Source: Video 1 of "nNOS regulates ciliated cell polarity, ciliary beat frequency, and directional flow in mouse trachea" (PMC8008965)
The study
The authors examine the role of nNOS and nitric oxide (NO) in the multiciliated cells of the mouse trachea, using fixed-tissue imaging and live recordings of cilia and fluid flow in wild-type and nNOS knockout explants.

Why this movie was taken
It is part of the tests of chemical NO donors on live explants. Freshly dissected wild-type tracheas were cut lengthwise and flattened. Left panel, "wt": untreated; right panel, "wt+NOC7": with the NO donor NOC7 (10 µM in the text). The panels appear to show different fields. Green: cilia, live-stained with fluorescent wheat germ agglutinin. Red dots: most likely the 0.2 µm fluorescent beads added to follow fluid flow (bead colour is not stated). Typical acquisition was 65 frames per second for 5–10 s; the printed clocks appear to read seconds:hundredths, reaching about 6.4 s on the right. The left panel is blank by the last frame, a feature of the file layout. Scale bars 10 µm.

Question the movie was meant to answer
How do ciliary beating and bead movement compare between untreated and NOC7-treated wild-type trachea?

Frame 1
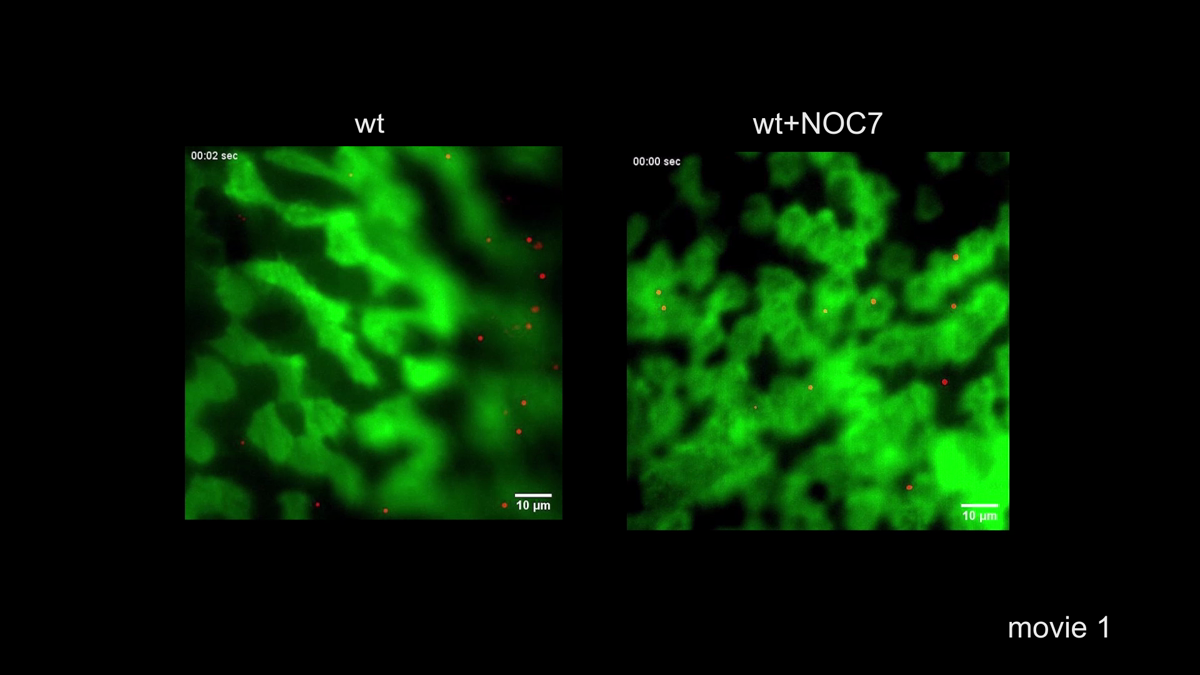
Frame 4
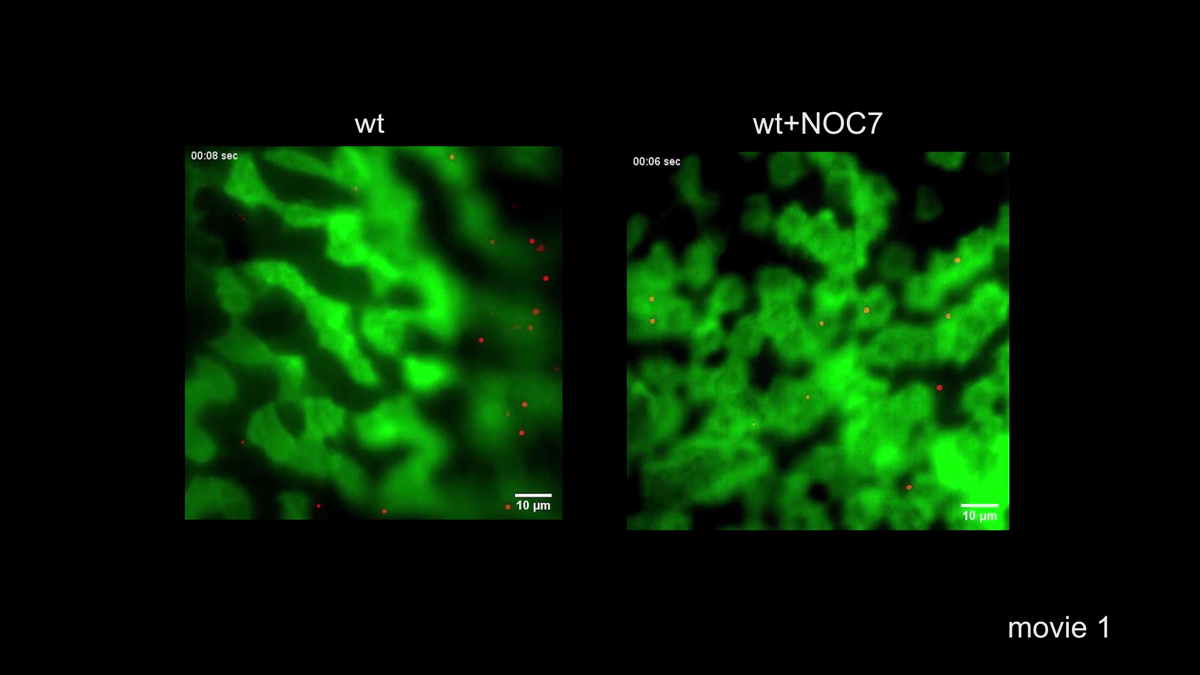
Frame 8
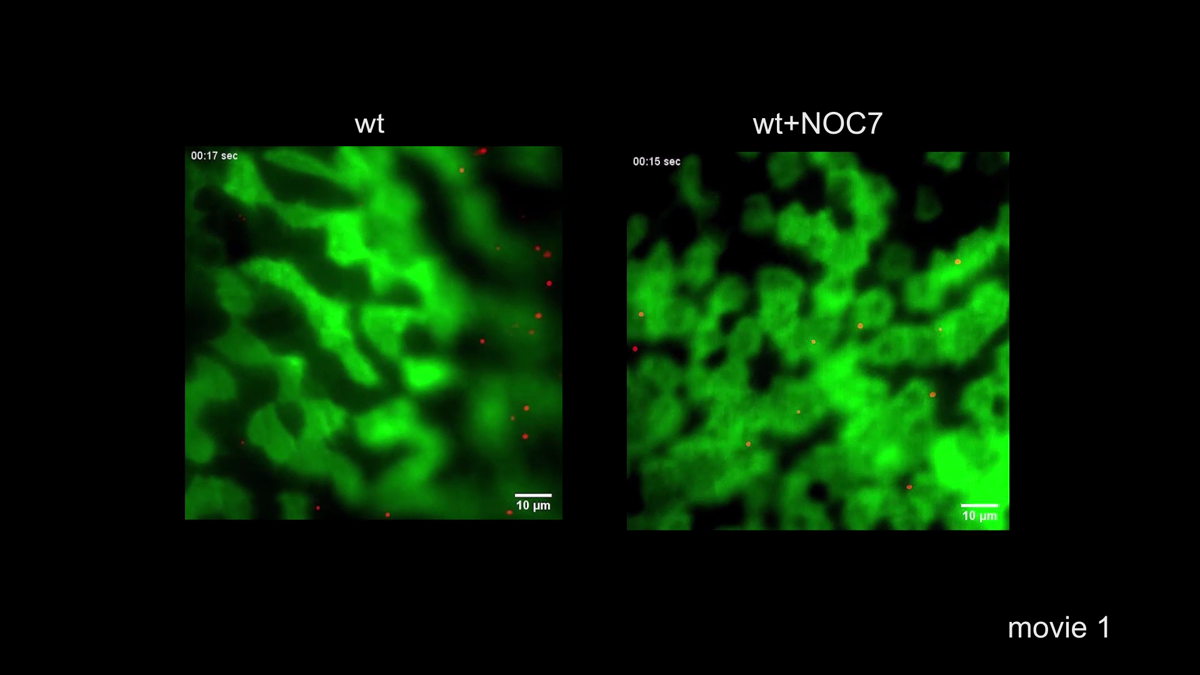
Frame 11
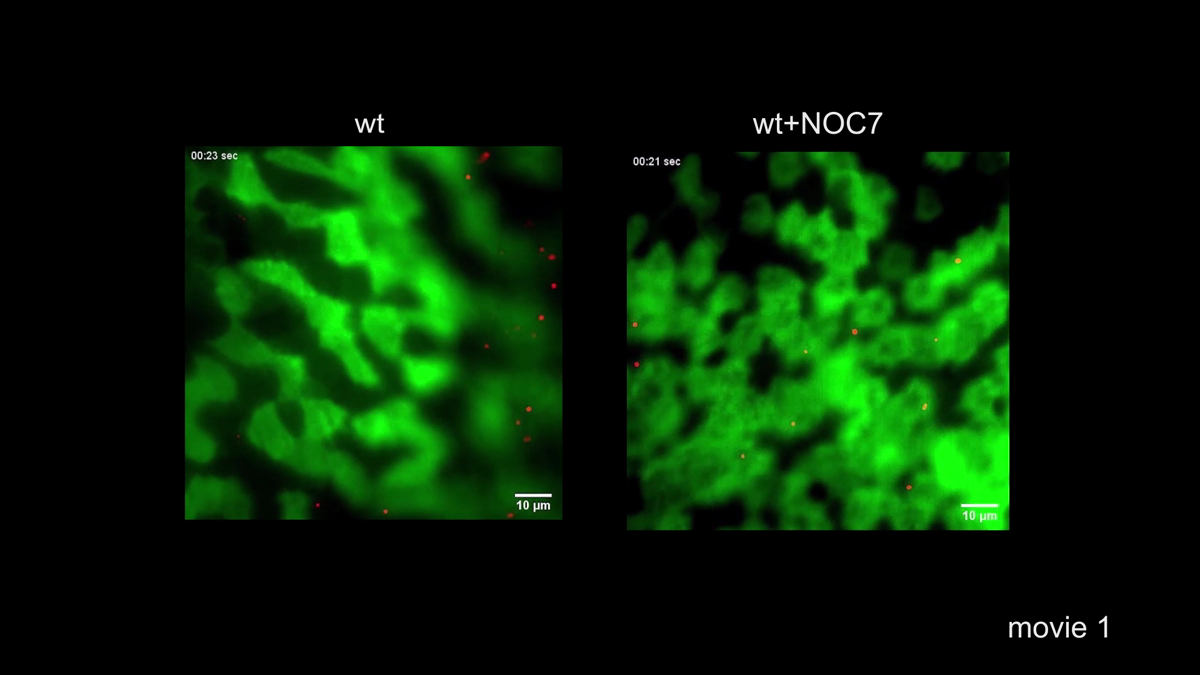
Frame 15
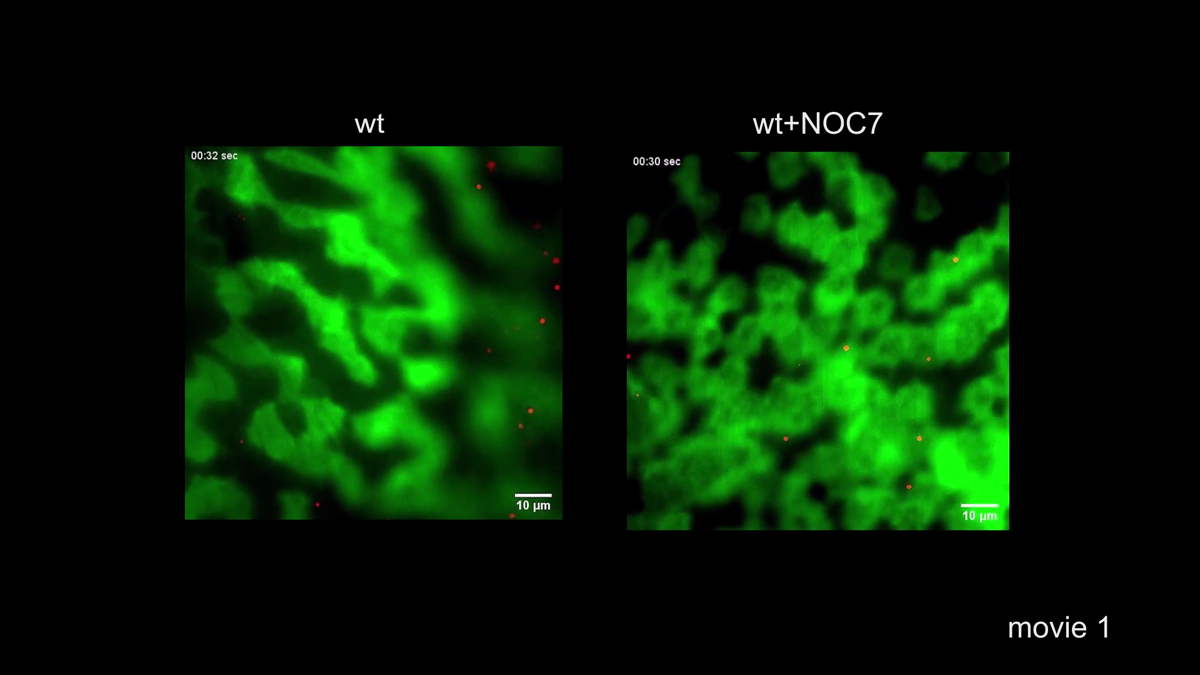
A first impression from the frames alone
Beads advance in pulses that repeat at the tuft posture interval, suggesting they feel individual strokes. Bead steps alternate between surges and near-pauses about three frames apart, the same interval at which in-focus tufts regain their outline. Ciliary flow is usually described as a smooth average, with stroke-by-stroke flow confined close to the cilia. Beads that pulse would therefore mark how near they are to the beating layer. Individual effective strokes are the likely driver, but uneven frame dropping during movie assembly could also make steps look periodic. The rocking of stuck beads argues against that being the whole cause.

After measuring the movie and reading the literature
Tracheal flow beads surge at the beat frequency
In untreated mouse trachea, about half of the tracked beads carried over the beating cilia (16 of 30) did not glide smoothly but surged and nearly stopped about ten times a second, close to the rate of the cilia, and in videos with slower cilia the surges were slower too.

What is missing comes first. Bead height was not measured, contact with cilia was not tested, and no phase-locking between a bead and the tuft below it was found in Video 1. Synthetic-bead injection was not run.

Cilia in the mouse trachea push fluid with a forward stroke and a recovery stroke. The paper reduces bead motion to average speed, direction and path. The question was whether beads in Video 1 move in steps, once per beat.

In untreated tissue many do. Bead speed swings between roughly 20-80 µm/s and near zero every three movie frames. Of 30 mobile tracks, 16 are individually periodic, with a common peak at 9.9 Hz. The cilia there beat at about 7-10 Hz; the paper gives 9.8 Hz. With NOC7 the average peak is similar, but only 3 of 17 tracks are periodic alone. Motion across the flow also carries the beat, so the pulses are not purely forward.

The worry about frame dropping was well founded. The clock rolls over at 60 and steps 2,2,2,2,2,3, so it appears to count 65 fps frames resampled to 30 fps, with a harmonic exactly at 10 Hz. The peak is lower but persists after correction. More decisively, other movies at the same rate pulse differently: about 5 Hz in knockout and ODQ tissue, 6-7 Hz in Video 5. Bead and tuft rates rank alike in 8 of 8 panels, or 7 of 7 without one where I set aside a peak at the sampling limit. Video 4 wild type was at chance, 1 of 17. Field shake is about thirty times too small.

Beat-driven flow is the best explanation, but the cause is inferred. Phase coherence with nearby tufts was absent in Video 1 and slight in Video 5 wt, and bead rate did not follow local tuft rate across the untreated field. Neighbouring beads there pulsed together to about 15-30 µm (r=0.47, 0.32, then near zero), but such a decline appeared in only 2 of 8 panels. Pulse depth did not follow a focus-based proxy for height. A 20 Hz mirror peak is not excluded by beads alone.

The paper draws wiggly tracks but, in the passages read, does not analyse their timing. A model already predicts a beat-frequency component close to airway cilia; its companion experiment reports mean speeds. What remains new is a measured bead pulse rate in mouse trachea: a clean instance of expected physics, of practical rather than conceptual interest.

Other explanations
1. Uneven frame dropping (about 2% as main cause). For: it exists; its six-frame cadence is 5 Hz with a harmonic exactly at 10 Hz, so V1 alone would be suspect, and removing the cadence lowers the V1 peaks. Against: the peaks survive interval correction and cadence removal, and other movies at the same rate peak at 4.6-7.2 Hz.
2. Stage or tissue vibration (about 2%). For: it would move beads together. Against: field shift 0.009 µm against 0.27 µm; V1 wt synchrony fades with distance.
3. Green light leaking into red and shifting centroids (about 2%). For: a dim copy of the tufts is in red. Against: steps are micrometre-sized; along-flow scatter exceeds cross-flow (11.9 vs 7.7 µm/s).
4. Direct contact with cilia tips or tethering to mucus (about 10%). For: stuck objects show a weak beat-band signal and cross-flow motion also carries the beat. Against: mobile beads travel tens of micrometres while pulsing. Not tested; height unknown.
5. Aliasing of a true 20 Hz beat (about 4%). For: mirror peak. Against: the 10 Hz peak is higher and published CBF is 9.8 Hz. Raw 65 fps data would settle it.

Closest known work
Nearest, PMC5510810 (opened in passages): model of micro-bead motion over airway cilia. Same: a first-order velocity oscillating at the beat, significant 'only very close to the ciliated edge', plus steady drift. Differs: theory in 2D, compared with mean bead velocity.
PMC5510807 (opened in passages): companion experiment with 4.5 µm beads over human nasal cilia. Same: tracer beads over airway cilia. Differs: mean speed against height; no bead pulse spectrum in the passages read.
PMC13672628 (opened in passages): mucus surface oscillates at CBF, particle traces smoothed for transport speed. Differs: mucus surface, not beads in fluid.
PMC12779159 (opened, search words had no match). PMC2654158, PMC6197291, PMC5845650: not opened, listings only.
Left as new: only the measured pulse rate of beads in mouse trachea and its ordering with tuft rate in 8 panels. The physics is expected. Seven searches in open papers cannot exclude an earlier report.

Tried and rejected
Bead-tuft phase coherence: null in both V1 panels, slight in V5 wt. Track-by-track frequency match in V1 wt: none. Tuft sharpness as height proxy: no relation except ODQ, n=5. Bead synchrony with distance: no decline in 6 of 8 panels. First tracker contaminated by panel edges and scale bars; border detections and non-moving objects excluded later. First mean tuft spectrum was NaN, replaced in a check. First bead-bead coherence was not time-corrected; redone. The 15 Hz bin in V2 KO+NOC7 was discounted after seeing it. Not run, and no calls left: synthetic-bead injection, a pair-independent synchrony test, Videos 3, 6, 7. So V4 wt at chance does not show absence; V1 and V5 serve as positive controls.

